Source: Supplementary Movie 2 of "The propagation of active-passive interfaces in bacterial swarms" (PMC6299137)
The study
The authors grow Serratia marcescens (strain ATCC 274) as swarming colonies on soft agar, expose part of a swarm to high-intensity light, and study cell motion in and around the exposed area. Swarming cells are densely packed rods, about 1 µm wide and 5–7 µm long, in a layer estimated to be about one cell thick.

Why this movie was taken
It is a sample recording of a light exposure and the period after the lamp is switched off. The light comes from an unfiltered mercury lamp (wide spectrum including ultraviolet), focused through the microscope and shaped by an aperture; exposure here lasts 150 s. It is a single greyscale view with no fluorescent marker described; small particles among the cells serve as tracers of motion. Imaging was on an inverted microscope. There is a white scale bar at lower right, but its length, the objective, the playback speed, the aperture shape and the frames at which the lamp goes on and off are not known from the available text. No clock is printed.

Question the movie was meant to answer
Does the motion of the swarming cells change during and after exposure to intense light, and if so where and when?

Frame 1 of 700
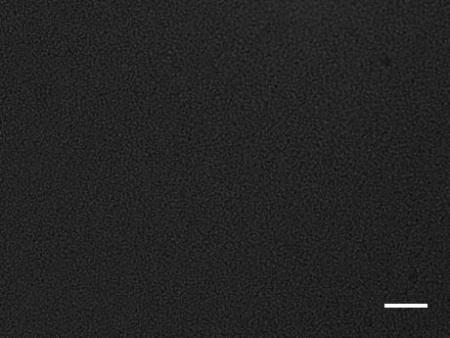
The layer filmed here is a swarm of Serratia marcescens, in which crowded rod-shaped cells swim through a thin film of liquid on soft agar. From other work, each swarmer carries many flagella, whose rotary motors are powered by protons flowing back into the cell. The flagella bundle and push the cell forward, while a secreted surfactant helps the film spread. At this crowding, neighbours align by collision and drag one another through the shared fluid, so swarms typically move as short-lived jets and vortices rather than as independent swimmers.

The experiment tests how that collective motion depends on each cell's propulsion. Intense wide-spectrum light with ultraviolet could disable cells locally, probably through reactive oxygen that damages the motors or the membrane potential driving them. Stopped cells would still occupy space and could obstruct active neighbours.

At present the swarm looks continuous and uniformly packed: a fine grain, from unstained cells refracting light, fills the field without gaps, clusters or an internal boundary. No patch is brightly lit, so the lamp is probably still off and the cells unexposed. Individual rods cannot be resolved reliably, and one frame cannot show motion, so active swarming is expected here but not yet demonstrated.

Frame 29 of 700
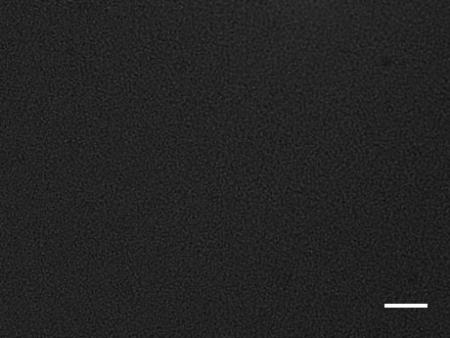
The swarm is in vigorous, unperturbed motion. The fine grain formed by the packed cells is completely rearranged between samples less than a second apart, if the later light exposure sets the clock: its correlation from one sample to the next is only about 0.02 across the whole field, and no patch holds its pattern. A dark speck stays in place throughout and keeps its own shape, so the sample is not drifting and imaging noise alone does not scramble everything. The speck is apparently stuck or outside the moving layer, and so does not act as a flow tracer. Rapid reshuffling is what flagella-driven rods would produce as they push past and drag their neighbours. The grain renews too fast for cells to be followed between samples, so speed, jets and vortices cannot be read.

The layer remains continuous, with no gap, cluster or quiet zone, and overall brightness is steady. The cells are therefore probably still unexposed, and this stretch serves as the baseline: if the light stops cells, their grain should persist from frame to frame instead of renewing.

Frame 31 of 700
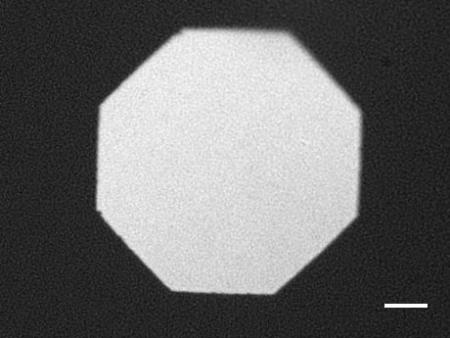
The lamp has come on, so part of the swarm now begins its 150 s dose: within two frames a sharp-edged octagon, the shape of the aperture, lights up while the surrounding cells stay as dim as before. This supports the earlier reading that the preceding frames were unexposed baseline. The brightness is lamp light, not a cellular response. The lit cells still form a continuous fine grain, with no gap, cluster or rim at the edge, so no effect on packing is visible yet, and motion cannot be judged across the jump in brightness.

Within the lit cells, flavins and porphyrins are probably absorbing the short wavelengths and starting to generate reactive oxygen, but damage to motors or membrane potential should build with dose. If cells are still swimming, they can cross the optical edge freely, so early exposure would be shared among cells passing through. Only if they slow or stop would the same cells stay inside and accumulate the full dose. The dim surroundings provide a largely unexposed comparison, apart from scattered light.

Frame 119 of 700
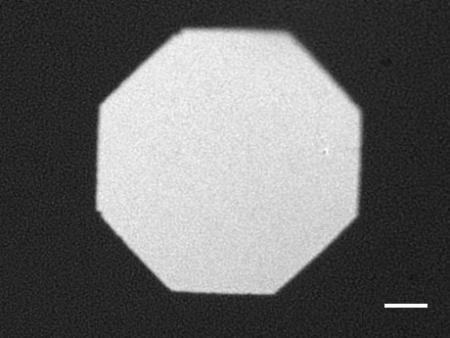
The exposed swarm begins to slow from its interior outward, while cells near the edge of the patch still swim. For about the first 15 s of light the grain among the lit cells renews as completely as before. From roughly 20 to 25 s it starts to carry over between samples in the central region, offset toward one side, and by about 38 s its correlation there has risen from near zero to about a quarter to a third. The dim cells outside stay near zero. The interior cells are therefore rearranging more slowly but have not stopped, as expected if motors weaken with accumulating dose, probably through oxidative damage to them or to the membrane potential.

A small bright particle near one edge of the patch tells the complementary story. It wanders back and forth over about two scale-bar lengths at roughly 0.2 to 0.3 scale-bar lengths per second, yet ends near where it began, while the dark speck outside stays put. Active cells there are still stirring the film in changing swirls. It therefore reports the margin, not the interior. Cells at the margin can swap with unexposed neighbours and so share the dose, which probably helps explain why slowing shows first inside.

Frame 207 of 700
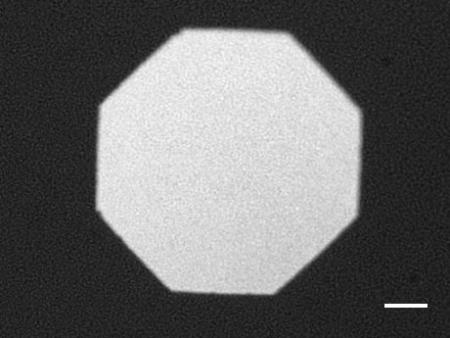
Exposed cells in the interior now jam into a nearly motionless domain. Grain there, which only partly carried over at the start of this interval, increasingly holds its pattern: its correlation from one sample to the next rises from about a quarter to more than a half. The area holding more than half its pattern grows from almost nothing to nearly half of the patch, leaving out the rim just inside the optical edge. Outside, the grain keeps renewing completely, so the arrest is confined to the exposed region. Flagella there are probably no longer generating enough thrust to rearrange neighbours.

The margin remains mobile. The small tracer near the edge pauses briefly, then travels about one and a half scale-bar lengths to the edge of the lit patch within roughly 17 s, at about 0.1 scale-bar lengths per second, slower than its earlier wandering. Flow at the margin most likely carried it across into dim light, although sinking out of focus is possible. The optical edge is thus no physical barrier.

The cells remain evenly packed, with no gap or cluster. The transition shows in their motion and not in their density, because stopped rods fill the layer just as well as swimming ones.

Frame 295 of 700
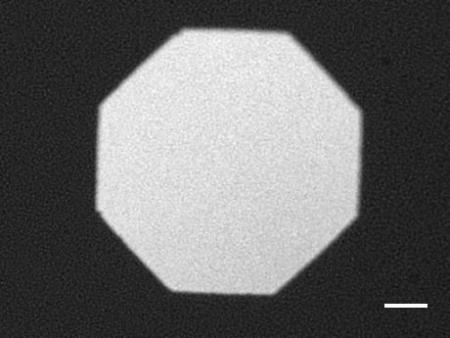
The arrested domain spreads outward and its core locks. The grain in the deepest part of the exposed area now repeats almost exactly from sample to sample, with a correlation near 0.9, and the area holding more than half its pattern grows from a little under half to about 70% of the patch inside its rim. Toward the edge of the lit patch the cells still rearrange, and outside it the grain renews as fast as ever. Progressive loss of flagellar thrust, probably as oxidative damage erodes motors or membrane potential, would let stopped cells accumulate in place. Active neighbours keep stirring only the margin.

A faint bright speck in the partly arrested zone, about a scale-bar length from the nearest edge, shows the same change on a small scale. It creeps about half a scale-bar length toward that edge over some 35 s and then nearly stops. That is roughly a tenth of the speed or less of the first tracer, although the two sampled different places. Slow creep fits cells that are mostly inert but still nudged by weak residual flow.

The lit layer shows no gap or cluster, so arrest comes without a visible change in packing.

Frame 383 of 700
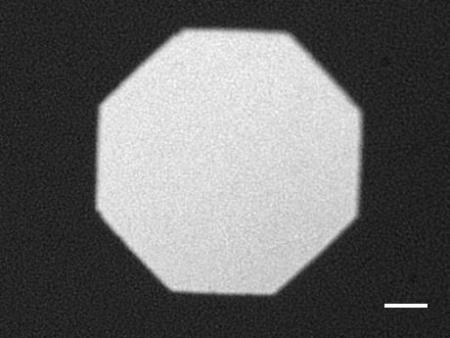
The exposed cells now form a nearly complete, locked domain that almost stops growing before the lamp goes off. In its core the grain is frozen: patterns 13 s apart match at about 0.95 or better, with no measurable displacement. The area holding more than half its pattern levels off at a little over 80% of the patch inside its rim. The locked region stays smaller than the lit area, with a partly mobile belt roughly half to one scale-bar length wide just inside the edge, and the surroundings still renew completely. A plausible reason for the plateau is a balance: light keeps stopping cells, while active neighbours at the border pull stopped ones away or mix fresh ones in.

The small particle a little under a scale-bar length inside the edge shifts only about a tenth of a scale-bar length. Grain around it also partly holds its pattern, so it is probably held among inert rods, although it could instead have stuck to the agar.

The lit layer stays evenly packed, so cells have apparently neither dispersed nor clumped. Loss of motor function, probably from photodamage to motors or membrane potential, fits best; whether the cells are dead cannot be seen.

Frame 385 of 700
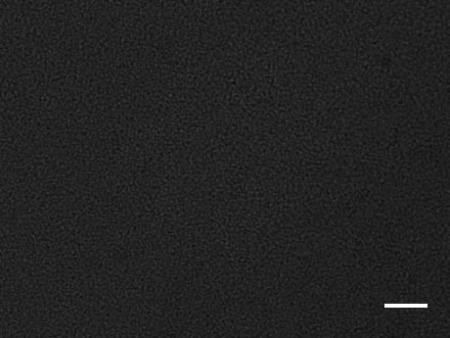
The exposed cells have now received their full dose, and those in the core remain locked as the lamp goes off. The octagon vanishes within two frames, so its brightness was lamp light and not a cellular response. If the lit stretch was the stated 150 s, each frame spans about 0.4 s, leaving a little over two minutes to watch what follows.

Despite the change of illumination, the grain in the core is still recognisably the same, with a correlation of about 0.65 across the switch. Near the former edge of the light it matches only weakly, and among unexposed cells not at all. The arrested cells therefore did not start moving the moment the light stopped, and their arrest is not an artefact of the lamp.

The formerly lit cells leave no clear outline in the dim layer, so they have not visibly lysed, cleared or piled up. New photochemical damage should largely cease now. What follows should separate two possibilities: temporarily stalled motors could restart throughout the domain as membrane potential recovers, whereas permanently paralysed cells would move only where active neighbours reach them and carry them away.

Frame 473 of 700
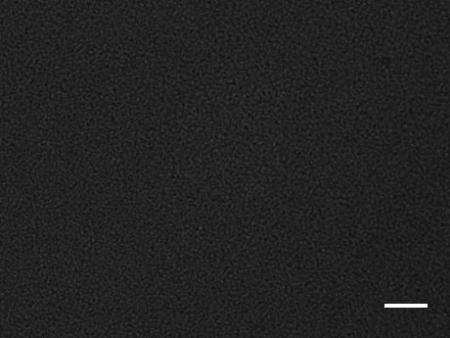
The active swarm immediately begins to eat into the arrested domain. Over the first 38 s or so after exposure, the region whose grain holds its pattern shrinks from a little over four scale-bar lengths across to just under three. The border moves inward all round, fastest in the first few seconds. Behind it the grain renews as completely as in cells that were never exposed, and the particle that had been held near the margin can no longer be followed as the cells around it start moving. Active neighbours probably collide with the outermost inert rods, pull them loose and mix them into the swarm.

The core does not recover. Its grain still matches its state just after lamp-off at about 0.97, so the same rods sit in the same places. If motors were restarting throughout the domain as membrane potential returned, the whole domain would loosen together; instead only the border changes. Earlier recovery of less exposed margin cells remains an alternative at this stage.

The once-lit cells remain in one continuous layer, with no gap or clump where the octagon's edge lay, so there is no sign of lysis or of cells piling up against the stopped core.

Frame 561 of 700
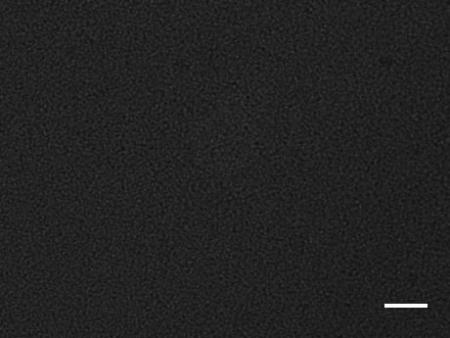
The arrested part of the swarm keeps being eroded from its margin inward. Between about 38 and 75 s after exposure, the domain of unchanging grain narrows from just under three scale-bar lengths across to just under two, its border advancing at a little over 0.01 scale-bar length per second. The same region shows as a faint patch slightly brighter than its surroundings, and the rods left in its core remain where they were when the lamp went off, with a pattern match still about 0.9.

This favours dispersal by active neighbours over recovery of motors. Cells in the core show no gradual loosening, and a given spot is freed only as the border reaches it. Among places that stopped at about the same moment during the exposure, and so have since taken a similar dose, those near the border have already been freed while those deeper in are still locked. Recovery set only by dose would have freed them together. Contact with moving cells could still help slightly damaged ones restart, which this recording cannot exclude.

The remaining domain lies off-centre within the formerly lit area, around the part that slowed first.

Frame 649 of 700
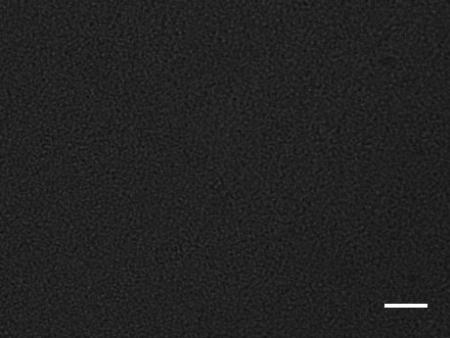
The last arrested cells are absorbed into the active swarm. The domain of unchanging grain shrinks from just under two scale-bar lengths across to about one by roughly 95 s after exposure, and is essentially gone by about 110 s. Its core, which had held the same pattern since lamp-off, loses it within some 25 s as the border closes in: the match drops from about 0.85 at some 83 s to about 0.6 and then a third, and is lost by about 109 s.

That order fits erosion: active neighbours can loosen only rods they can reach, and each layer removed exposes the next. Any one place takes tens of seconds to pass from locked to moving, so the border is a broad zone of partly loosened cells and not a sharp line. Once the domain is no wider than that zone, the whole remnant loosens together. In Bacillus swarms too, immotile cells are either rearranged by motile ones or form traps for them (PMC9200279); here rearrangement wins.

No hole or clump is left, so moving cells fill the space as the stopped ones disperse. Whether the freed rods swim or are only carried cannot be seen.

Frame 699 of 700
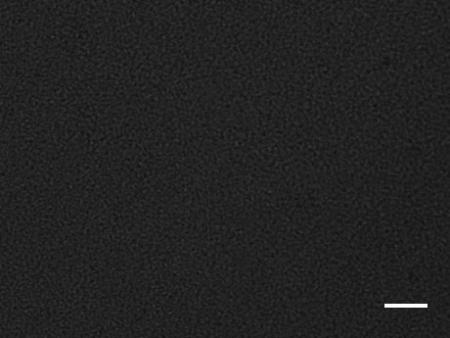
The swarm ends the recording as one continuous, uniformly moving layer. A last trace of persistent grain in the formerly lit area fades within the first few seconds of this interval. After that the grain there renews as completely from sample to sample as it does among cells that were never exposed, with no domain keeping its place or pattern. Motion has therefore returned to the whole area within about two minutes of the lamp going off, and no hole, clump or scar is left behind. The dark speck outside stays fixed, so the sample has not drifted.

This fits inert rods having been dispersed among active swimmers, so that the swarm restored its collective motion by mixing, whether or not the damaged cells ever swam again. Renewed grain shows that the layer is being stirred, but not which cells do the stirring: once mixed, a paralysed rod carried by its neighbours looks the same as a swimmer. Nor does it give a speed, so whether the flow is as vigorous as before exposure is not shown.

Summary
A *Serratia* swarm moves because proton-driven flagellar motors propel crowded rods, which drag one another through a thin film. Before exposure, its fine grain renews completely between samples less than a second apart. The lamp lit an octagonal patch from about frame 31 to frame 384; if this was the stated 150 s, each frame spans about 0.4 s. Grain inside the patch began to persist after roughly 20 to 25 s of light. An arrested domain formed in the interior by about 45 to 60 s and spread until it nearly filled the patch. It levelled off at slightly less than the lit area, with a mobile belt at its margin. After lamp-off the domain shrank from its border inward, from a little over four scale-bar lengths across to nothing in about 110 s. Cells in its core held their places until the border reached them. The layer never showed a hole or pile-up. Active neighbours most likely dispersed the stopped cells.

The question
Yes: motion changes both during and after exposure. During exposure it slows and then stops, first in the interior (from about frame 90), with nearly half of the patch inside its rim arrested by frame 207 and about 80% by frame 350. A particle near the edge kept wandering and crossed out of the patch by about frame 160, so the margin stayed mobile. A second particle, in the partly arrested zone, crept and then nearly stopped. Outside the patch the grain renewed fully throughout. After exposure the arrested domain narrowed to about 2.8 scale-bar lengths by frame 473 and 1.8 by frame 561, and was gone by about frame 650; by the end the area renewed its grain as fast as its surroundings. Grain renewal shows where cells move but gives no speeds or flow directions, so any change in speed outside the patch is not known.

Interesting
1. Cells swim through the first tens of seconds of light, then stop from the interior outward. Damage may need to reach a threshold, and cells near the edge may share the dose by swapping with unexposed neighbours. Confidence in the timing and order is high, in the cause low. Repeating at several intensities, with a membrane-potential dye in separate samples, would test whether stopping follows accumulated dose.

2. The domain stops growing while the light is still on, slightly short of the lit edge. Stopping by light and erosion by active neighbours may balance there. Confidence is moderate, since the outermost rim could not be judged against the bright edge. Varying the aperture size would test it.

3. The arrested cells do not recover together once the light ends. The core keeps its exact pattern until the border arrives, and places that stopped at the same time are freed earlier if they lie nearer the border. I am fairly confident that this reflects erosion more than dose-set recovery, but not about whether freed cells swim again. Tracking sparsely labelled exposed cells would show that, viability staining would separate de-energised from dying cells, and exposing a whole isolated swarm would show whether motors restart without active neighbours.

